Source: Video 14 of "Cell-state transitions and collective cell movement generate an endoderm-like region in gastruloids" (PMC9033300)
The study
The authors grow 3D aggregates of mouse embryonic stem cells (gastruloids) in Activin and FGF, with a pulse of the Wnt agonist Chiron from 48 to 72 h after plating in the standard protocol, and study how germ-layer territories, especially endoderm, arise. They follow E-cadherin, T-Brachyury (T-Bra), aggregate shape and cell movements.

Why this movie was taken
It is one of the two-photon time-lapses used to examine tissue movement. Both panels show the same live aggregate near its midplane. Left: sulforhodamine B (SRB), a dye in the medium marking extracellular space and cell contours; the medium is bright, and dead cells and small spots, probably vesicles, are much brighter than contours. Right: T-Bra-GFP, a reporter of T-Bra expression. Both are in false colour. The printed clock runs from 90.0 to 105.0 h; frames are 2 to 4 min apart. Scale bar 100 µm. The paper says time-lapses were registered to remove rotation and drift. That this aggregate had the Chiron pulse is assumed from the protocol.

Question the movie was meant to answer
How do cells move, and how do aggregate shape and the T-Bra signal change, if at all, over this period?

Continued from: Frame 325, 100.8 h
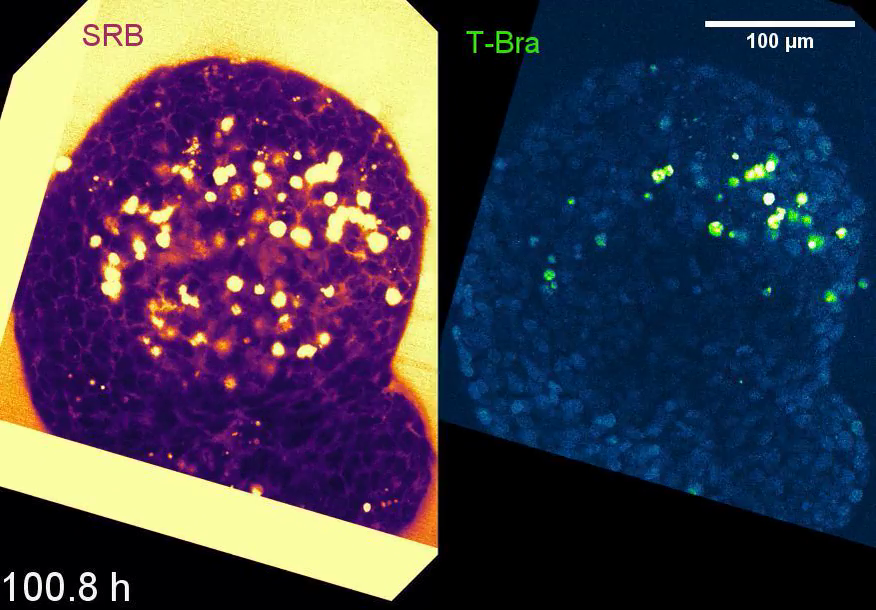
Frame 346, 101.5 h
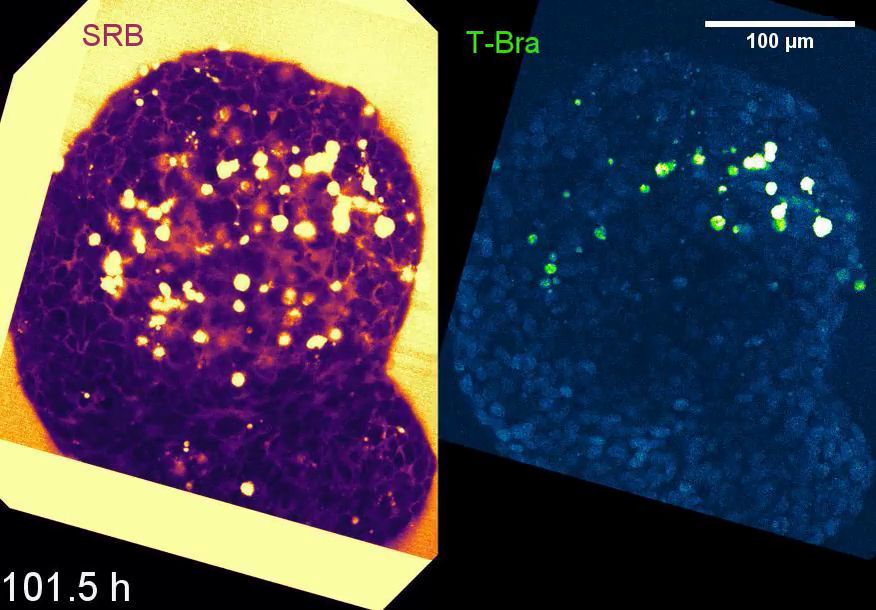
The gastruloid's fold loses its overhang, its T-Bra-side shoulder sloping away from a simple corner, but stays about 30 µm deep. The repeated change between open and undercut favours a drifting section, whereas the depth itself has not relaxed. Stretched cell outlines still run across the axis near the corner, so the boundary persists.

The lobes go on parting. T-Bra-low tissue moves capward, up to about 13 µm/h along the notched flank, while T-Bra-side tissue moves poleward at about 4 µm/h. Most core dead bodies move less than 10 µm, again showing little mixing. On the notched flank, one shifts gradually by roughly 15 µm to lie at the tissue margin, probably carried by this flow, though the aggregate may be extruding it. Another, poleward of the band, becomes bright by 101.0 h and stays so, either entering the section or filling with dye.

SRB keeps spreading between intact cells of the notched flank, but not of the opposite one. Not all small SRB spots in the T-Bra-side lobe are fleeting; at least one tight group near the flank opposite the notch persists throughout, as retained vesicles could.

Living nuclei stay dim for T-Bra-GFP. Several dead bodies on the notched flank brighten late, which does not indicate renewed expression.

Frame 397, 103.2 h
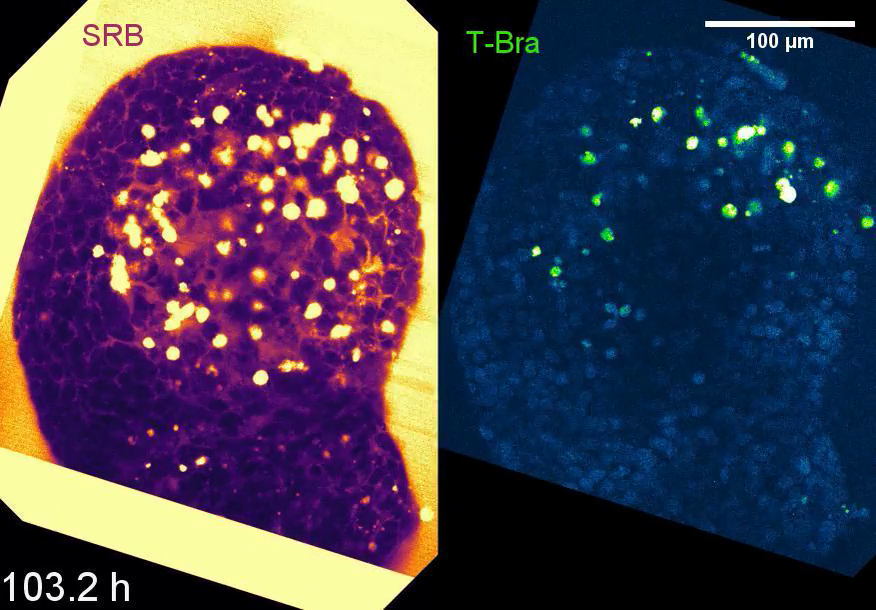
The gastruloid's two lobes now turn in opposite directions. In the T-Bra-low lobe the core moves toward the notched flank at about 8 to 9 µm/h, the notched flank moves capward at about 12 µm/h and the opposite flank slightly poleward, a slow turn of about 4°/h. Cells of the T-Bra-side lobe instead stream poleward and away from the notched flank at about 12 µm/h, single cells covering roughly 15 to 30 µm. A dead body in that lobe is carried 15 to 20 µm poleward the same way until lost at the field edge by 103.0 h. In-plane rotation of the whole aggregate cannot do this, so tissue shears across the lobe boundary and extends. The part in view now spans about 350 µm, longer than the whole section earlier (about 310 µm).

The T-Bra-low interior keeps loosening beneath a compact rim. SRB fills a branching network near the notched flank, and by 102.7 h broader pools surround dark, intact cells in the core. Widening spaces around dying cells could produce this, though a new section may contribute, since the dead-free rim at the cap thins from about 65 to 45 µm.

The fold persists, but its shoulder flattens after 103.0 h. Living nuclei stay dim, and the T-Bra-side lobe is no longer brighter for T-Bra-GFP than the cap; new bright spots mostly match dead bodies.

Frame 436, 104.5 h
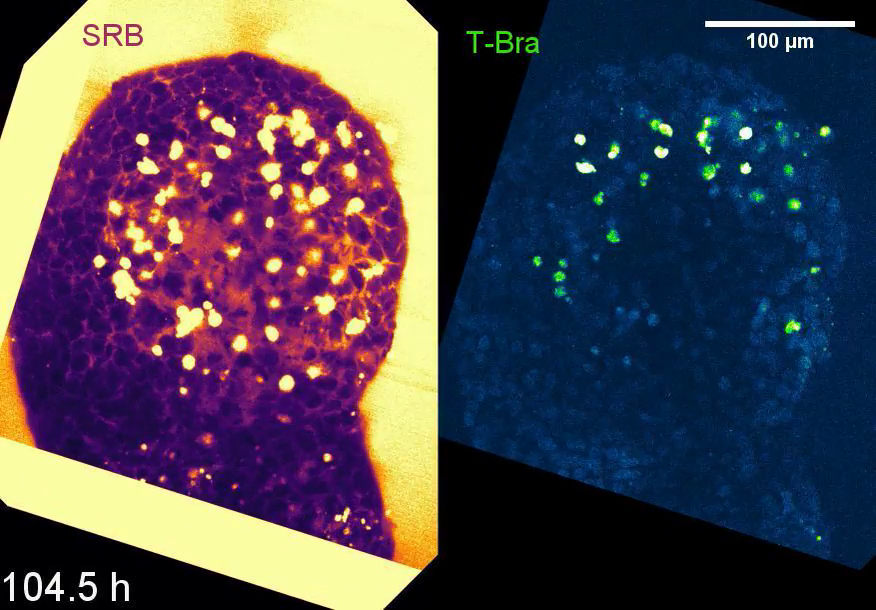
The gastruloid's two lobes keep shearing past each other across their boundary. The band's central leading dead body moves steadily, about 17 µm in 1.3 h, toward the notched flank, together with living cells of the core at about 7 to 12 µm/h, and the flank opposite the notch moves poleward. T-Bra-side cells beyond the fold meanwhile stream poleward and away from the notched flank at about 10 to 18 µm/h. The fold's corner recedes about 15 µm and the T-Bra-side flank by a similar amount, bringing that body from about 80 to 50 µm from the corner. In-plane rotation would turn both lobes the same way, but they turn oppositely, so tissue shear or bending is likely, though slow tilting could contribute. The T-Bra-side shoulder keeps flattening gradually, as tissue streaming poleward along it would produce.

The looser interior becomes more marked. SRB-filled gaps outline intact cells near the notched flank and extend toward the fold, while the opposite flank stays compact, strengthening the case for widened extracellular space. Vesicle-like spots brighten and persist near the T-Bra-side flank, perhaps retaining internalised dye.

Living nuclei stay dim for T-Bra-GFP. Dead bodies brighten or fade separately, with no sign of renewed expression.

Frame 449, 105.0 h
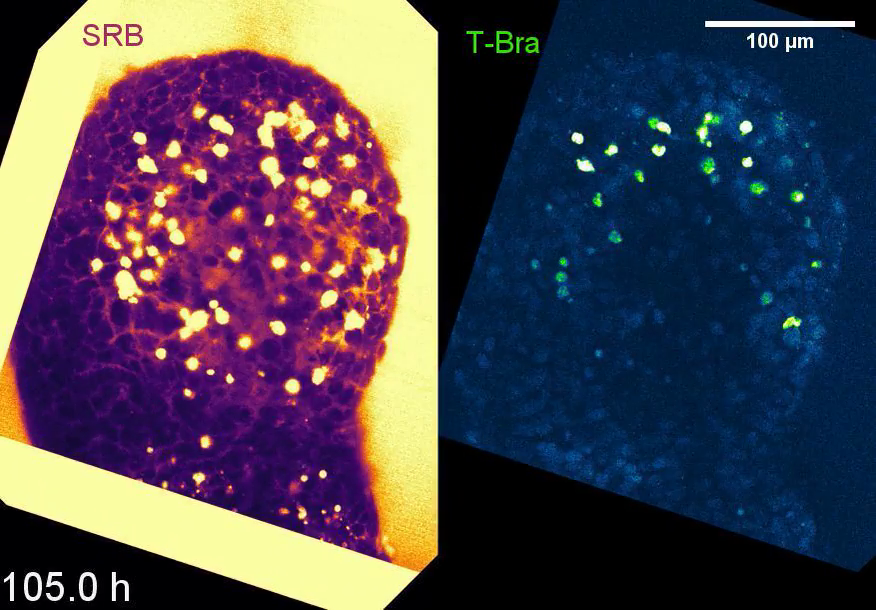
The gastruloid's two lobes keep shifting past each other across their boundary, as in the previous hours. Several core dead bodies, including the band's central leading one, move about 4 to 5 µm toward the notched flank, while those on the opposite side barely move. T-Bra-side cells still stream poleward and away from the notched flank, and that flank recedes by up to 10 µm, gradually. Slow shear or bending fits this, although tilt remains possible. The flank now runs nearly straight away from a shallow corner, so the lobe resembles a neck more than a rounded bulge. Even with its pole outside the field, the part in view spans about 340 µm along the axis, against about 310 µm for the whole section at 95.5 h, so the gastruloid has lengthened in section.

SRB still outlines intact cells in the looser interior. A large, dark, rounded profile becomes distinct by 104.8 h and persists, perhaps a cell rounding for division or simply entering the section.

Living nuclei remain dim for T-Bra-GFP, and the brightest spots remain dead bodies. Over 15 h, the movie shows folding, lengthening and coherent streaming within and between the lobes without large-scale mixing, but it cannot separate bleaching from loss of T-Bra expression.

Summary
A gastruloid polarises without extraembryonic tissue. In related work, Wnt-induced T-Bra becomes restricted to one pole, which then leads elongation (PMC5702072). Here, that polarised state already exists at 90.0 h: nuclei with strong T-Bra-GFP crowd one end of a slightly ovoid aggregate, and dead cells form an arched band in the T-Bra-low half. Until about 93.6 h the midplane enlarges from roughly 225 by 265 to 250 by 315 µm, while cells in the T-Bra-rich half stream at about 10 to 17 µm/h in a slow swirl past the nearly still band. From 93.6 to 97.0 h the streaming weakens and one flank folds near the T-Bra boundary, dividing the tissue into two lobes; flattened cells arch into the fold. The fold deepens from about 8 to 30 µm by 101 h, though its undercut varies with the section. From about 97.8 h the lobes move apart along the axis, and from 101.5 h they turn in opposite directions, leaving a neck-like outline by 105.0 h. From about 100 h the T-Bra-low interior loosens, mostly near the notched flank. T-Bra-GFP fades from the start and no longer marks the T-Bra-side lobe by 103.2 h.

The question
The movie largely answers the question on movement and shape. Cells move coherently, not as mixing individuals: T-Bra nuclei and SRB contours give the same flow, fast in the T-Bra half early, slow around folding, and sheared between the lobes late. The ovoid becomes a folded, two-lobed aggregate that lengthens: at 105.0 h about 340 µm is in view with the T-Bra pole cut off, against about 310 µm in all at 95.5 h. How much it lengthens is unknown. A single plane, a jump of section at 97.5 h and slow drift can hide or mimic flow. Polarised T-Bra-GFP clearly fades, early on by a similar fraction at both ends, which favours bleaching; lower expression cannot be excluded. Late bright spots match dead bodies.

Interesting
1. Dead cells lie mainly in the T-Bra-low half at 90.0 h, beneath a living rim and outside the main flow. Death may be fate-dependent, or dead cells may be sorted there. The pattern is clear; its cause is not. Cleaved-caspase-3 staining with fate markers from 72 h, live death reporters and caspase inhibition would test this.

2. T-Bra tissue streams toward one flank before that flank folds (90 to 97 h), and the lobes later counter-rotate across the fold (101.5 to 105.0 h). Another aggregate of the study shows core flow toward the T-Bra pole with return flow in the rim, so this may be a one-sided version. The flow could bulge the flank, or a tense interface could bend it. Crawling with differential adhesion can model gastruloid elongation (PMC10866519). I am fairly sure of the flow and fold, unsure of the mechanism. Full-depth cell tracking, phospho-myosin staining, laser cuts and acute myosin inhibition would help.

3. SRB spreads between intact cells of the T-Bra-low core and notched flank from about 100 h, while the opposite flank and the T-Bra-side lobe do not change. This could be early cavity formation, loosening adhesion or damage from death or imaging. Similar pools arise in two other time-lapses of the study, so a section effect alone is unlikely; confidence is moderate. Unimaged controls, dextran filling, and podocalyxin, ZO-1 and E-cadherin staining would distinguish these.

